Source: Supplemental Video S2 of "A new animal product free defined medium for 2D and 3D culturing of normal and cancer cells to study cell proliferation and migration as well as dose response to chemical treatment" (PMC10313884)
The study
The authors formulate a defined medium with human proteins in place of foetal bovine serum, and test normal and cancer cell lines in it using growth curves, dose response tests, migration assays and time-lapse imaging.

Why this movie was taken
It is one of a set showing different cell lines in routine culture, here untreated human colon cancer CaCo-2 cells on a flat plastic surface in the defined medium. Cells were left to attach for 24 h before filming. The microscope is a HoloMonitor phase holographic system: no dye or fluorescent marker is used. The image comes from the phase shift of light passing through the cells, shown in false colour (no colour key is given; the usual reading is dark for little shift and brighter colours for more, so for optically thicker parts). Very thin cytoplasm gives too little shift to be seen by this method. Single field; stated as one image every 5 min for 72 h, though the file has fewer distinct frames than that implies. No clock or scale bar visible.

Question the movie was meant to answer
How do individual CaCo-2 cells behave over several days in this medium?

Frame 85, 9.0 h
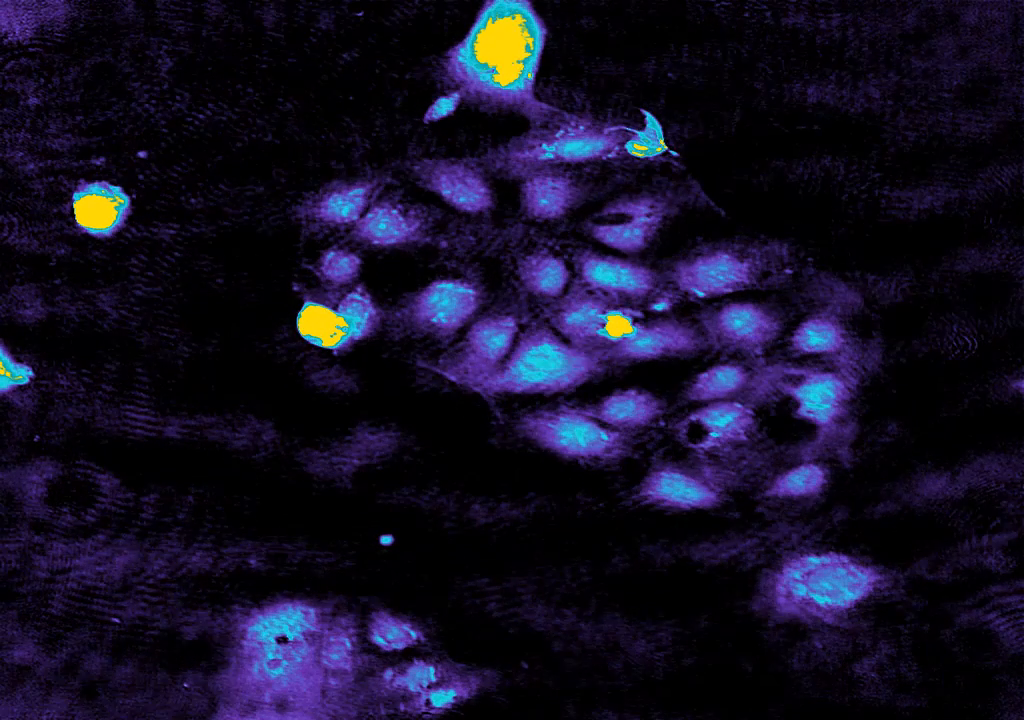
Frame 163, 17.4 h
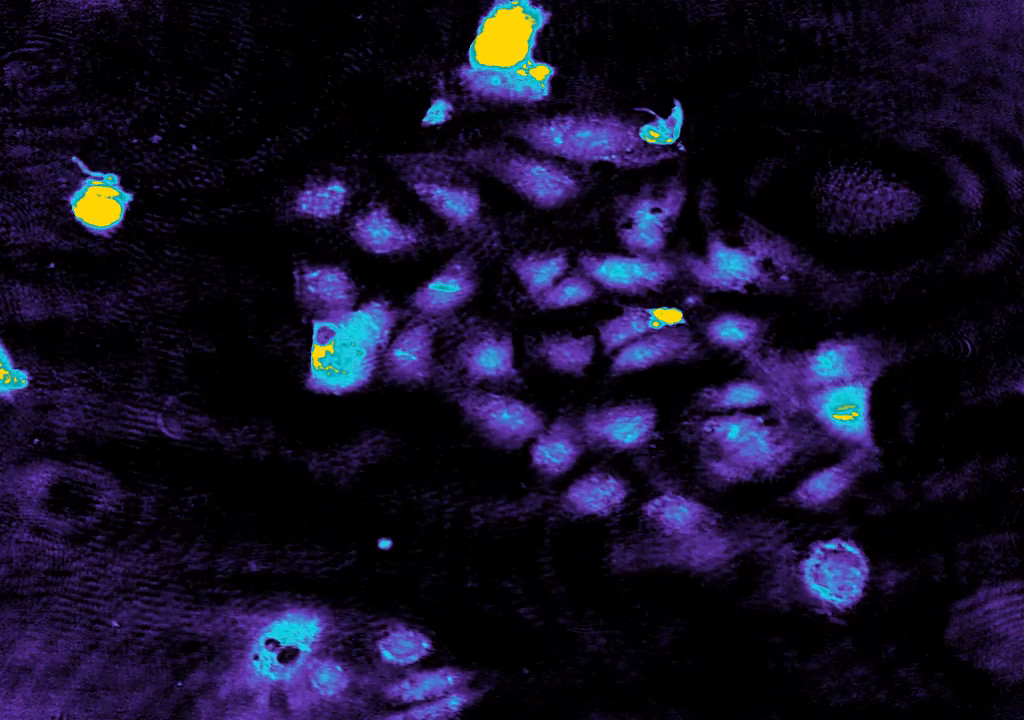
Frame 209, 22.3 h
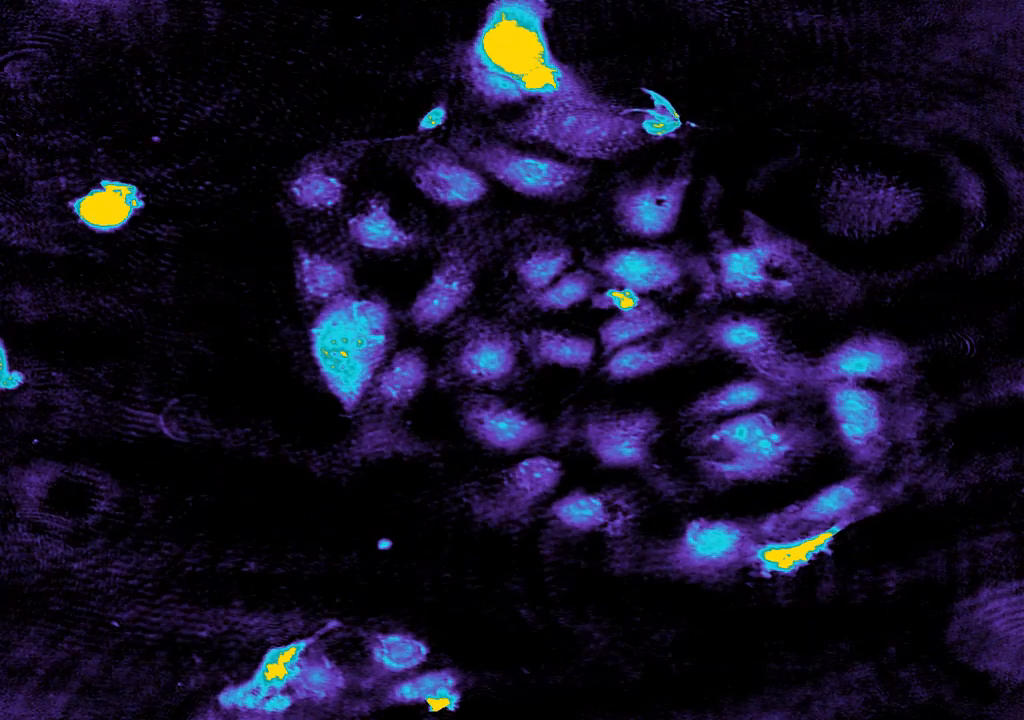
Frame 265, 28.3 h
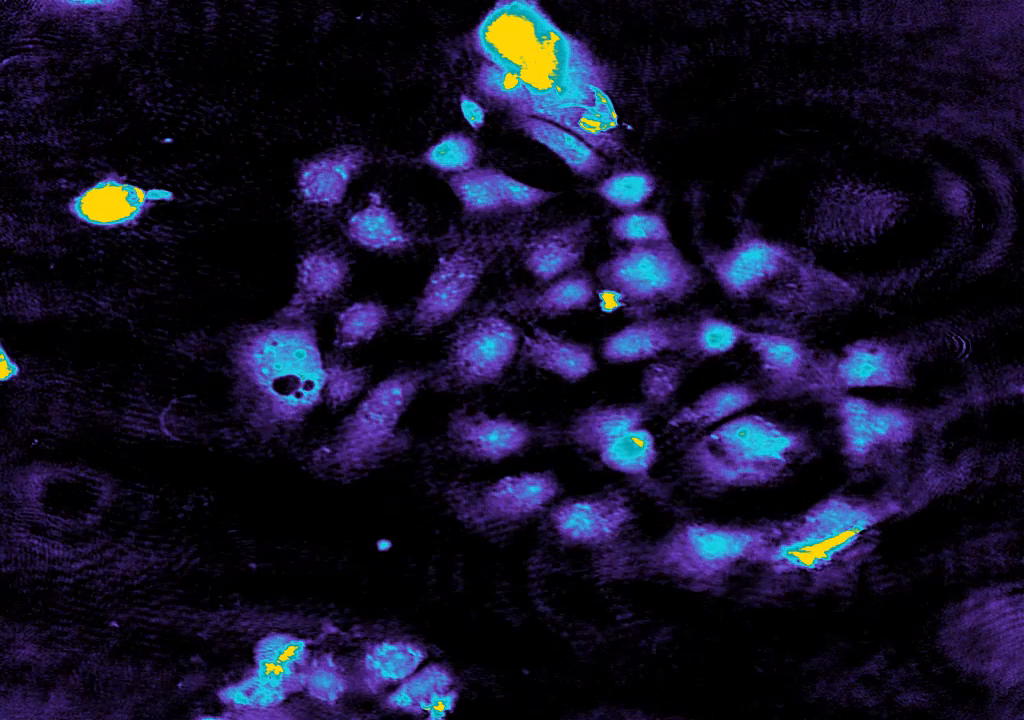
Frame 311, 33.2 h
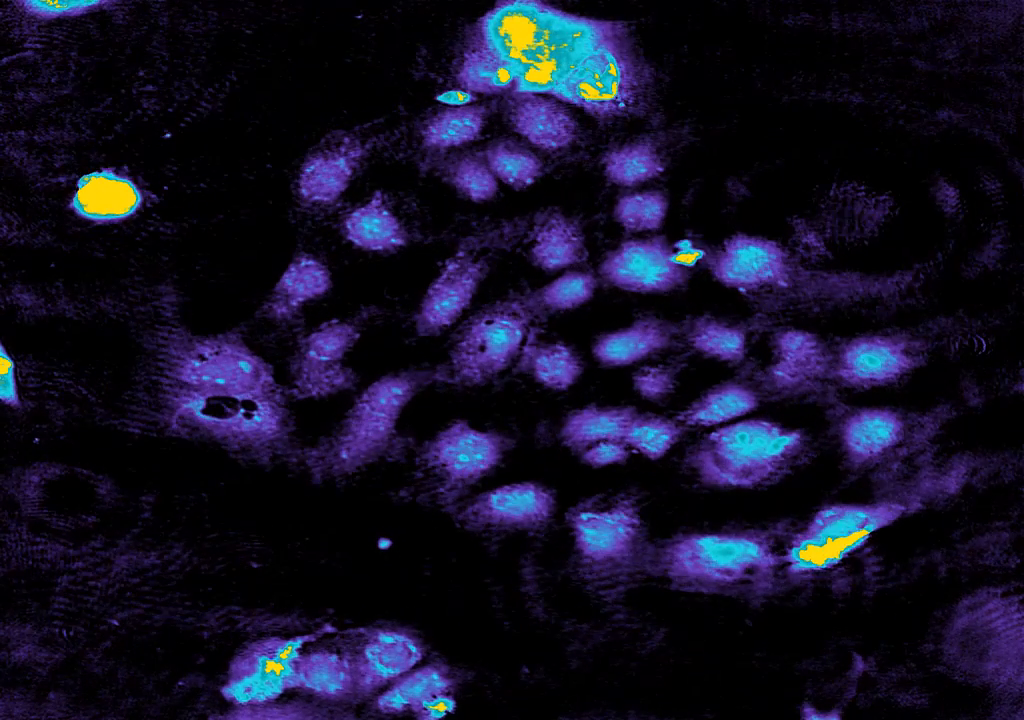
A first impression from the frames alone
Apparent cell engulfment or fusion, then a vacuole, then a three-way division in the same mass. Seen: a smooth round cell touches the island, stays thick for hours, and by 16-22 h shares one smooth outline with its thickened neighbour. From about 25 h this mass spreads and carries enlarging sharp dark holes. It rounds at 34-35 h with a hole still inside, and between 36.2 and 36.4 h parts into three bodies that all re-spread. Known: extra centrosomes from cell fusion, failed cytokinesis or entosis can cause multipolar spindles. Inference: the early merging may be the cause of the three-way split a day later, with the hole as a remnant of the engulfed cell. The notes treat these as separate events. The weak point is that a smaller cell emerges beside the mass at about 25 h, so the early stage may have been overlap only.

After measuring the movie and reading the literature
Big cell splits three ways; no fusion first
In one case in one movie, a large colon cancer cell overlaps a smaller neighbour for about half a day, the neighbour reappears, and the large cell then fills with vacuoles and divides into three, so the earlier contact is more likely overlap than a fusion or engulfment.

What cannot be tested comes first: this film has no membrane, DNA or centrosome label, no height, and a clipped colour scale, so cause and ploidy are beyond it. Everything below rests on one event in one movie.

The striking part is real. At about 36 h a rounded cell with a hole in it becomes three-lobed, and within one sampled interval is three bodies on a common hub. The neighbour is visible outside it throughout and makes its own ordinary division soon after. It is the one three-way division among ten divisions I looked at. This has the form of a tripolar mitosis. The hole goes into the largest daughter; two daughters last to the end and the smallest condenses, probably dead.

The proposed cause is not supported. A thick round cell settles against a smaller neighbour and the two share one outline. With slow brightness removed, the neighbour can be told apart until about 15.6 h and again from about 17.4 h, and a body like it slides out at 24-25 h. Between those times, for about 1.3 h, it is hidden, so continuity is inferred there. A rough phase scale reads it at 321-358 before contact and 416-434 afterwards, a rise close to that of a nearby control cell. The joint mass also equals the parts, but this scale changed up to 1.6-fold when another cell thickened, so that sum is weak evidence. After separation the large cell shows one big nucleus. A second, fainter body also comes out; it later joins the neighbour's outline and is best read as its cytoplasm, though a hidden third cell is possible.

The hole is not good evidence for a swallowed cell, but it is not clean evidence against one either. Some dark spots are present during the overlap; the main holes enlarge later. One other large cell, followed at the lower left, forms similar holes with no merging seen.

The better account is overlap by an unusually large cell, about four times its neighbours on the same rough scale. That such cells may carry extra centrosomes and divide multipolarly is known, as is tripolar division in a colon cancer line. Fusion before multipolar division has been filmed after heat stress. Here neither ploidy nor cause is shown.

The paper says only that several divisions are seen and that thin cytoplasm is invisible; its still CaCo-2 image could not be opened. Two other movies gave a weak negative. This is an ordinary example of a known event, preceded by an overlap that looked like merging.

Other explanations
1. Lasting fusion of R and N, then tripolar mitosis. For: one smooth outline for about 10 h; N unseen at about 149-161. Against: a body like N leaves, its flat-state proxy is not reduced, R has one nucleus. 4%.
2. Entosis, with the hole as a corpse vacuole. For: a hole and small dark spots exist during the overlap. Against: N leaves; nothing dense is seen in the main hole until faint internal texture late; one other large cell (1 of 1 other followed) forms similar holes with no merging seen, though it contracts and does not divide three ways. 3%.
3. Engulfment with escape of N alive. Fits the 1.3 h gap and re-emergence; height is not resolved. 5%.
4. A third, hidden cell accounts for the second emerging body. That body joins the first in one outline by frames 325-331, which then divides in two, so N's own cytoplasm is the better reading. 12%; it does not rescue fusion.
5. One of the three bodies is a separate cell. Against: lobes of one mass and a hub at 339-341, N outside. 2%.
6. Two rapid bipolar divisions. Against: three parts within one 13 min sampled interval. 1%.

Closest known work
Nearest: PMC2289843 (opened, passages): multipolar mitoses in cancer lines, 4% in SW480 colorectal cells, mostly tripolar or tetrapolar. Same: three-way division in a colon cancer line. Differs: fluorescence with chromosome counts, not CaCo-2. What is left as new: only one more example, in CaCo-2, label-free.
- PMC13325660 (opened, passages): spontaneous tripolar mitosis about 1-2% in MCF10A, high daughter survival. Differs: line and dye; here 1 of 3 daughters appears to die.
- PMC3208627 (opened, passages): tetraploid cells with abnormal p53 divide multipolarly more often. Ploidy not measured here.
- PMC6721694 (opened, passages): heat-induced fusion or failed cytokinesis followed by multipolar division, filmed. The proposed chain, not supported here.
- PMC5505699 (abstract only): mitotic entosis; not matched.

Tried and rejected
- Absolute dry mass: rejected (no colour key, clipping, thickness dependence).
- Watershed at frames 61-73, 343 and 393 mislabelled touching cells; those values were not used.
- Diameter-based volume growth: not used, as the mother is not a sphere.
- An apparent three-body event at 33-36 h at the lower right was two ordinary divisions beside bright debris.
- One-to-three detector in S4 too nonspecific, in S3 too dim.
- My first statement that all holes arise after the neighbour leaves was withdrawn after a check.

